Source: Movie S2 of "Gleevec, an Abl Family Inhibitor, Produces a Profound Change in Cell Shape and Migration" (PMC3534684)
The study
The authors culture NBT-II cells, a rat bladder carcinoma line, on collagen-coated substrates, where the cells migrate individually. They treat them with Gleevec (imatinib), an inhibitor of Abl family tyrosine kinases, and examine cell shape, migration, adhesion to the substrate and contractility.

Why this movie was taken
It follows a living cell before and after the drug is added, so that the same cell serves as its own comparison. Gleevec (20 µM) was added at time 00:00; earlier frames have negative times. The substrate was coated with 10 µg/ml type I collagen. It is a single-panel, greyscale differential interference contrast (DIC) recording with a 60× objective; there is no fluorescent marker, and no colour reports a molecule. Frames are 10 s apart, played back at 6 frames per second. The printed clock runs from −02:00 to 08:00, read as minutes:seconds, which fits the frame interval and frame count. No scale bar is visible in the first and last frames.

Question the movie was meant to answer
Does the cell's shape or behaviour change after Gleevec is added and, if so, how, where in the cell and how soon?

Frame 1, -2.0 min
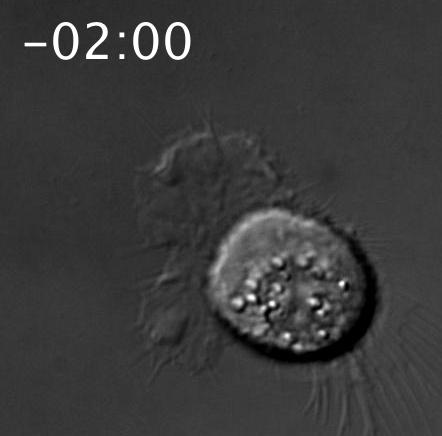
This single NBT-II carcinoma cell is polarised for crawling, two minutes before it meets the drug. A thin lamella spreads over the collagen on one side of a tall, domed cell body packed with refractile vesicles or granules, and long, fine fibres trail from the opposite side. These are most likely retraction fibres, membrane tethers left at old adhesions, so the cell has probably been moving away from them, though one frame cannot show motion.

In crawling cells generally, Arp2/3-driven actin assembly pushes the lamellipodium forward, integrins grip the collagen, and myosin II pulls the body along and frees the rear. Abl kinases act on this machinery through adaptors such as Crk and regulators of Rac and Rho. Imatinib also inhibits the collagen receptor DDR1, so a response would not by itself prove that Abl is responsible.

The protrusion is currently modest and uneven: its margin is ragged, with raised ridges that are probably ruffles, fine spikes resembling filopodia, and indentations between separate lobes. The steep body suggests that tension or limited adhesion is keeping the cell from flattening. DIC shows thickness gradients rather than actin or adhesions. The test is whether this balance between spreading and contraction shifts after Gleevec.

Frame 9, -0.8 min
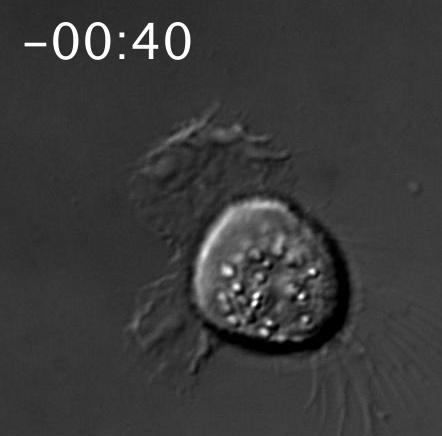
The untreated cell is crawling: in 80 s its body moves into the lamella by roughly one-sixth of its own width, while the trailing fibres largely hold their places on the collagen. This supports reading them as retraction fibres and rules out simple stage drift. The rear edge withdraws steadily and the vesicles are carried along largely as a group, so the body is moving as a unit, probably through actomyosin contraction pulling against front adhesions and releasing the rear.

The lamella meanwhile gains little ground. Its far margin thickens into a continuous ridge by about −01:30, then breaks into folded ruffles, as happens in other cells when actin assembly continues but the new membrane fails to anchor and lifts. The cleft between the two lobes deepens as the margin there pulls in.

Before Gleevec, then, this cell already ruffles, moves and retracts locally. A drug effect must exceed this baseline, for example as sustained, broader spreading or a halt in body movement.

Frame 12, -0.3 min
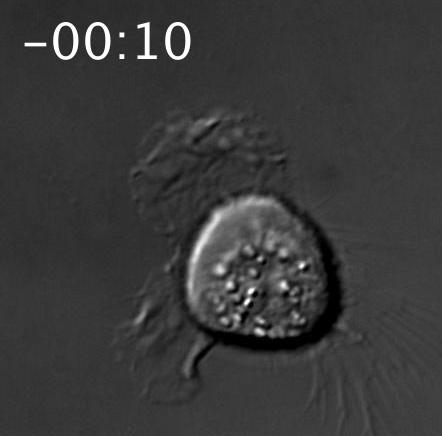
Still without drug, the cell opens a fresh lamellipodium at the rearward flank of its smaller lobe. Within 10 to 20 s a thin sheet with a smooth, rounded margin spreads past the older ragged edge, and the lobe's outer side also creeps forward. This is probably a local burst of branched-actin assembly. Beside it, a short, jagged fold thickens into a curved ridge running up to the cell body, either a ruffle or membrane gathered under tension; DIC cannot separate these.

The larger lobe advances little. Its continuous marginal ridge breaks into scattered folds, some lying further back from the edge, as expected if unanchored ruffles are swept rearward. The body meanwhile moves on by about 5% of its width, with its vesicles largely in formation and the trailing fibres still in place.

Untreated protrusion is therefore local and can start within seconds, so a single new lobe after Gleevec would not be evidence of a response; simultaneous spreading around much of the margin would be.

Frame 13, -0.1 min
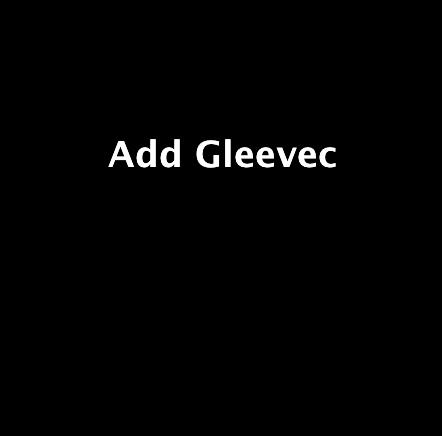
The cell now meets 20 µM Gleevec, but a title card hides it, so this interval shows nothing of its response. Its last untreated state, at −00:10, is the reference: a tall, domed body, a thin lamella in two lobes with scattered ruffles, a small fresh lamellipodium, and trailing fibres still anchored to the collagen.

Imatinib is a small molecule that enters cells and holds Abl kinases in their inactive form. Existing phosphotyrosines on Abl substrates such as Crk and Cas must then be removed by phosphatases, which can take seconds to minutes. If this pathway restrains protrusion or sustains contraction, the margin should probably change within minutes, without new gene expression.

Adding medium can also disturb a cell through flow, temperature or solvent, and this movie has no vehicle control. A brief twitch would therefore mean little; a sustained change would be more persuasive.

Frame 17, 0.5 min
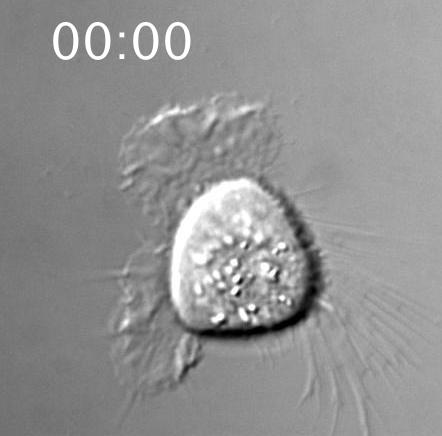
At the printed 00:00 the cell reappears further along its path than 10 s of crawling allows. Measured against fibres still fixed to the collagen, the body has advanced about as far as it normally went in 50 s before the drug, and image brightness and framing have changed. The recording was therefore probably interrupted while Gleevec was added, so the cell may have been exposed for part of a minute already.

Its behaviour is nevertheless still that of the untreated cell. The steep, domed body holds the vesicles, ruffles mark the margin of the larger lobe, and a cleft separates it from the smaller lobe, where the thick fold beside the body persists. The fresh sheet seen there before addition has become a ragged, ruffled margin, again showing how short-lived local protrusion can be. The rear and the flank between the smaller lobe and the trailing fibres carry no broad lamella, and the fibres stay attached, so drug addition has caused no gross detachment.

Any Abl inhibition has not yet visibly changed protrusion. The bare rear and flank are useful places to watch, because new sheets there would mean a loss of front-restricted protrusion.

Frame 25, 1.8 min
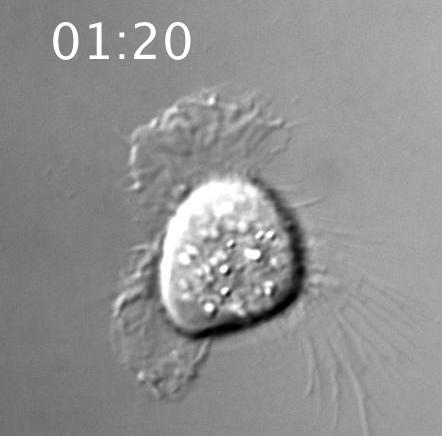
Over the first 80 seconds on the drug clock, the cell keeps crawling in the same direction and shows no broad spreading. The body advances by about one-tenth of its width, roughly 70% of what it covered in 80 s before the drug, but one cell's variable pace cannot make that a drug effect. As the rear corner rounds and pulls in, short fibres become exposed beside it while the older ones stay attached, so contraction and rear release still seem to work.

Protrusion is being redistributed within the existing lobes. The larger lobe's outer side draws in and folds into a strong ridge, while its opposite shoulder extends slightly. The smaller lobe loses its thick fold by about 00:40 and edges outward at its tip, but its margin near the cleft buckles into ruffles. Actin assembly probably continues against poorly anchored membrane, as before treatment.

The rear still has no clear lamella. Abl may not yet be fully inhibited, or its downstream effects may lag.

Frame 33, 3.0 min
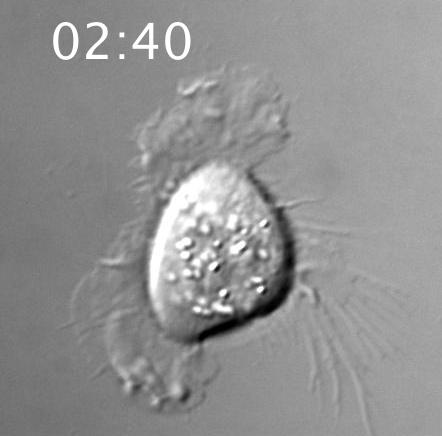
Between 01:20 and 02:40 the cell protrudes more broadly: both lobes now send out thin lamellipodia while the body keeps moving more slowly. The smaller lobe changes most. By 01:40 a smooth, rounded sheet spreads from its outer side near the cleft, leaving the former margin behind as a ridge. Its edge then advances without the earlier stalls, and by 02:40 fine spikes cross it. Its tip also widens toward the bare flank, although thick ruffles persist there. The larger lobe extends at its far shoulder while its outer side draws in slightly.

This probably reflects more branched-actin assembly, better anchorage of new membrane, or both. It exceeds the single small lobe that opened before the drug, so it may be an early Gleevec response, but two spreading sites are not yet the whole margin.

The body narrows toward the larger lobe, becoming egg-shaped, and shifts by under one-tenth of its width, about half its untreated pace. Traction still works, but front and body are beginning to separate. A short fold appears among the fibre roots at the rear corner from about 02:00, possibly the start of protrusion there or merely gathered membrane.

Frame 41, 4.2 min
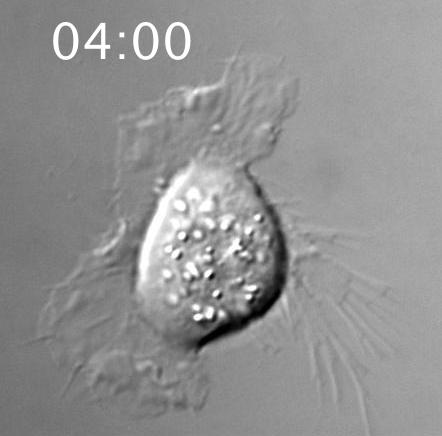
The cell is now spreading more than it did before the drug, in both breadth and persistence, while its body almost stalls. The smaller lobe's outer edge advances fairly steadily by about a quarter of the body's width, with long spikes crossing it, while its thick ruffles sink into thinner folds. The larger lobe's outer side, which had drawn in, reverses by about 03:10. By 03:50 it has sent a thin sheet toward the smaller lobe, narrowing the cleft, and its far shoulder also extends.

Flatter ruffles alongside advancing margins suggest that new membrane is anchoring to the collagen better, with actin assembly continuing. The body's slope softens where it meets both lobes and its vesicles show more distinctly, so the body may be lowering as contraction relaxes; a focus shift could contribute.

The body creeps only about one-twentieth of its width, roughly a quarter of its untreated pace and its slowest so far. Protrusion has therefore become uncoupled from body translocation, as expected if the pull on the body weakens or the rear holds on more firmly; the trailing fibres are indeed still attached. The rear-corner fold changes shape without becoming a lamella, so protrusion remains largely front-restricted. The timing fits Abl inhibition but does not prove it.

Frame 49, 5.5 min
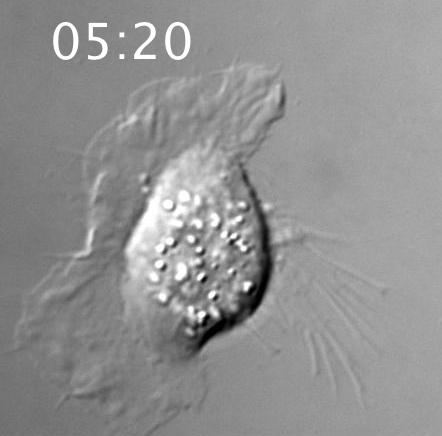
The cell merges its two front lobes into one broad, nearly continuous lamella, the clearest departure yet from its untreated behaviour. From about 04:30 the larger lobe's outer side pushes forward by roughly a quarter of the body's width. By 05:20 its sheet has filled most of the cleft and meets the smaller lobe at a raised seam, while the smaller lobe keeps widening. Branched-actin assembly in better-anchored membrane could produce this, though DIC cannot show the adhesions.

The body's slope flattens into both lobes and spreads into a tapered, grainy apron at the larger one. With the margins advancing too, this strengthens the case for real flattening, perhaps through lower contractility.

The gain is not universal: the larger lobe's far shoulder draws in and thickens. The body picks up again after its near-stall, to a little under half its untreated pace by the vesicles it carries, and the longest trailing fibre shortens, so traction and rear release are resuming. The flank and rear remain without a broad lamella, so polarity persists.

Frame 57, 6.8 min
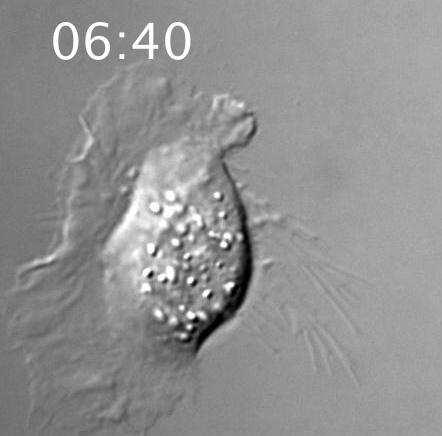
The cell now couples its enlarged front to faster body movement: the body advances by about one-eighth of its width in 80 s, recovering to roughly two-thirds of its untreated pace. The rear edge follows, exposing short new stubs on the collagen, while several older trailing fibres shorten. Traction and rear release therefore still work, which argues against a general loss of contractility, although a partial reduction remains possible.

Protrusion shifts between lobes. The smaller lobe's outer margin slows and nearly stalls after about 06:00, except beside the seam, whereas from about 06:10 the larger lobe pushes a thin sheet past its ridged outer margin. The seam between them lengthens outward. Meanwhile the larger lobe's far shoulder draws in steadily and crumples into a thick, ruffled knob, probably through adhesion loss and local contraction. Protrusion is thus being concentrated toward the direction of travel.

The body's front slope spreads slightly ahead of its vesicles, and the grainy apron at the larger lobe broadens, so the flattening persists. The rear and flank still form no broad lamella. Gleevec's probable effect so far is sustained frontal spreading with polarity retained.

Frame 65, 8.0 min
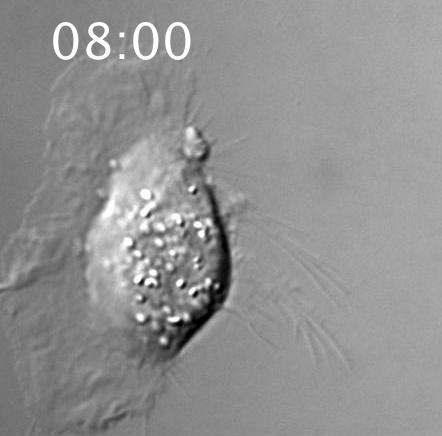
By eight minutes, the cell presents a thin, almost unbroken lamella along its leading side and keeps crawling, though part of the smaller lobe has left the view. The larger lobe pushes its outer margin forward by about a quarter of the body's width, and its strong marginal ridge flattens away by about 07:50. That fits new membrane staying down on the collagen instead of folding back, probably through better anchorage, lower contractility or both. The smaller lobe's visible outer margin hardly advances, so the larger lobe now leads.

The sides withdraw as the front gains. The crumpled knob at the far shoulder shrinks to a small bead, exposing fine retraction fibres around it. The smaller lobe's flank also pulls in, leaving short fibres. The body advances by about one-seventh of its width, roughly three-quarters of its untreated pace, so traction and release still work.

Across the movie, sustained frontal spreading becomes visible by about 01:40 on the drug clock and ruffles later flatten, the body slows and then recovers, and the rear never spreads broadly. This timing fits a rapid effect on kinase signalling, but one cell without a vehicle control cannot establish Abl as the target.

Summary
A crawling carcinoma cell pushes its front out by actin assembly, anchors it to collagen through integrins, and uses myosin II to pull the body forward and release the rear. That machinery is known from other work, since DIC shows only its mechanical results. Before Gleevec (−02:00 to −00:10), this cell was already polarised and moving steadily. It had a tall, domed body, two thin ruffling front lobes separated by a cleft, and trailing retraction fibres. For about 80 s on the drug clock its protrusion behaved much the same. By 01:40 the smaller lobe was spreading a smooth sheet, and from about 03:10 the larger lobe followed, while the body slowed almost to a stall. By 05:20 the two lobes had met across the cleft as one broad lamella. By 08:00 the front was thin and nearly continuous, its strong ruffles had flattened, and the body sloped gradually into it. The body had regained about three-quarters of its untreated pace, the rear kept withdrawing and the far shoulder collapsed to a bead, so traction, rear release and polarity persisted. Better anchorage or lower contractility probably explains the spreading.

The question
The movie answers this partly. Shape and behaviour do change: the cell gains a broader, flatter lamella along its leading side, its ruffles subside and its body lowers and elongates. Its outline, fibres excluded, grows by about 40% between 01:20 and 06:20, having stayed within a few per cent before the drug. Spreading begins by about 01:40 and is unmistakable by 05:20. The body's pace falls to about a quarter of the untreated value between 02:40 and 04:00, then recovers. Comparing 01:20 with 05:20 and 08:00 shows the shape change best; −02:00 gives the untreated shape, although its darker image makes ruffles harder to compare. The rear never forms a broad lamella. The cell moved about 50 s' worth across the title card although the clock advances only 10 s, so the delay after real exposure is uncertain by most of a minute. In the paper's separate control movie, an untreated cell's lamella narrowed and split over ten minutes while its body kept a steady pace, so such spreading is not inevitable. With one treated cell and no vehicle control, however, the movie cannot prove that Gleevec caused the change or that Abl was the target. Adhesion and contractility are only inferred.

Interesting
1. Spreading stays at the front, and the far shoulder collapses while the leading side expands. The drug may amplify existing polarity, or the shoulder may simply be losing a competition for actin or membrane. The pattern is clear, the cause uncertain. Rac and RhoA biosensors, with vehicle controls, would test it.

2. Ruffles flatten as the margin advances, although folds in the lamella still move back toward the body. New membrane may anchor sooner, or rearward pull may weaken. In other epithelial cells stimulated with HGF, Abl inhibitors reduce RhoA activation and actomyosin contractility (PMC4422589); in glioblastoma cells imatinib raises p130Cas, FAK and paxillin phosphorylation without needing Abl or DDR1 (PMC4904410). I am fairly confident of the flattening, less of the mechanism. Paxillin TIRF, actin-flow imaging and traction force microscopy would separate these, and Abl knockdown would test the target.

3. The body nearly stalls while the front spreads fastest, then speeds up once the lobes begin to merge. Contractile pull may fall and later be restored through new front adhesions, or the old trailing fibres may hold the rear until they shorten. The slowdown is clear, its link to the drug uncertain, because unaided pauses also occur in crawling cells. Traction force microscopy with vehicle-treated cells would tell.

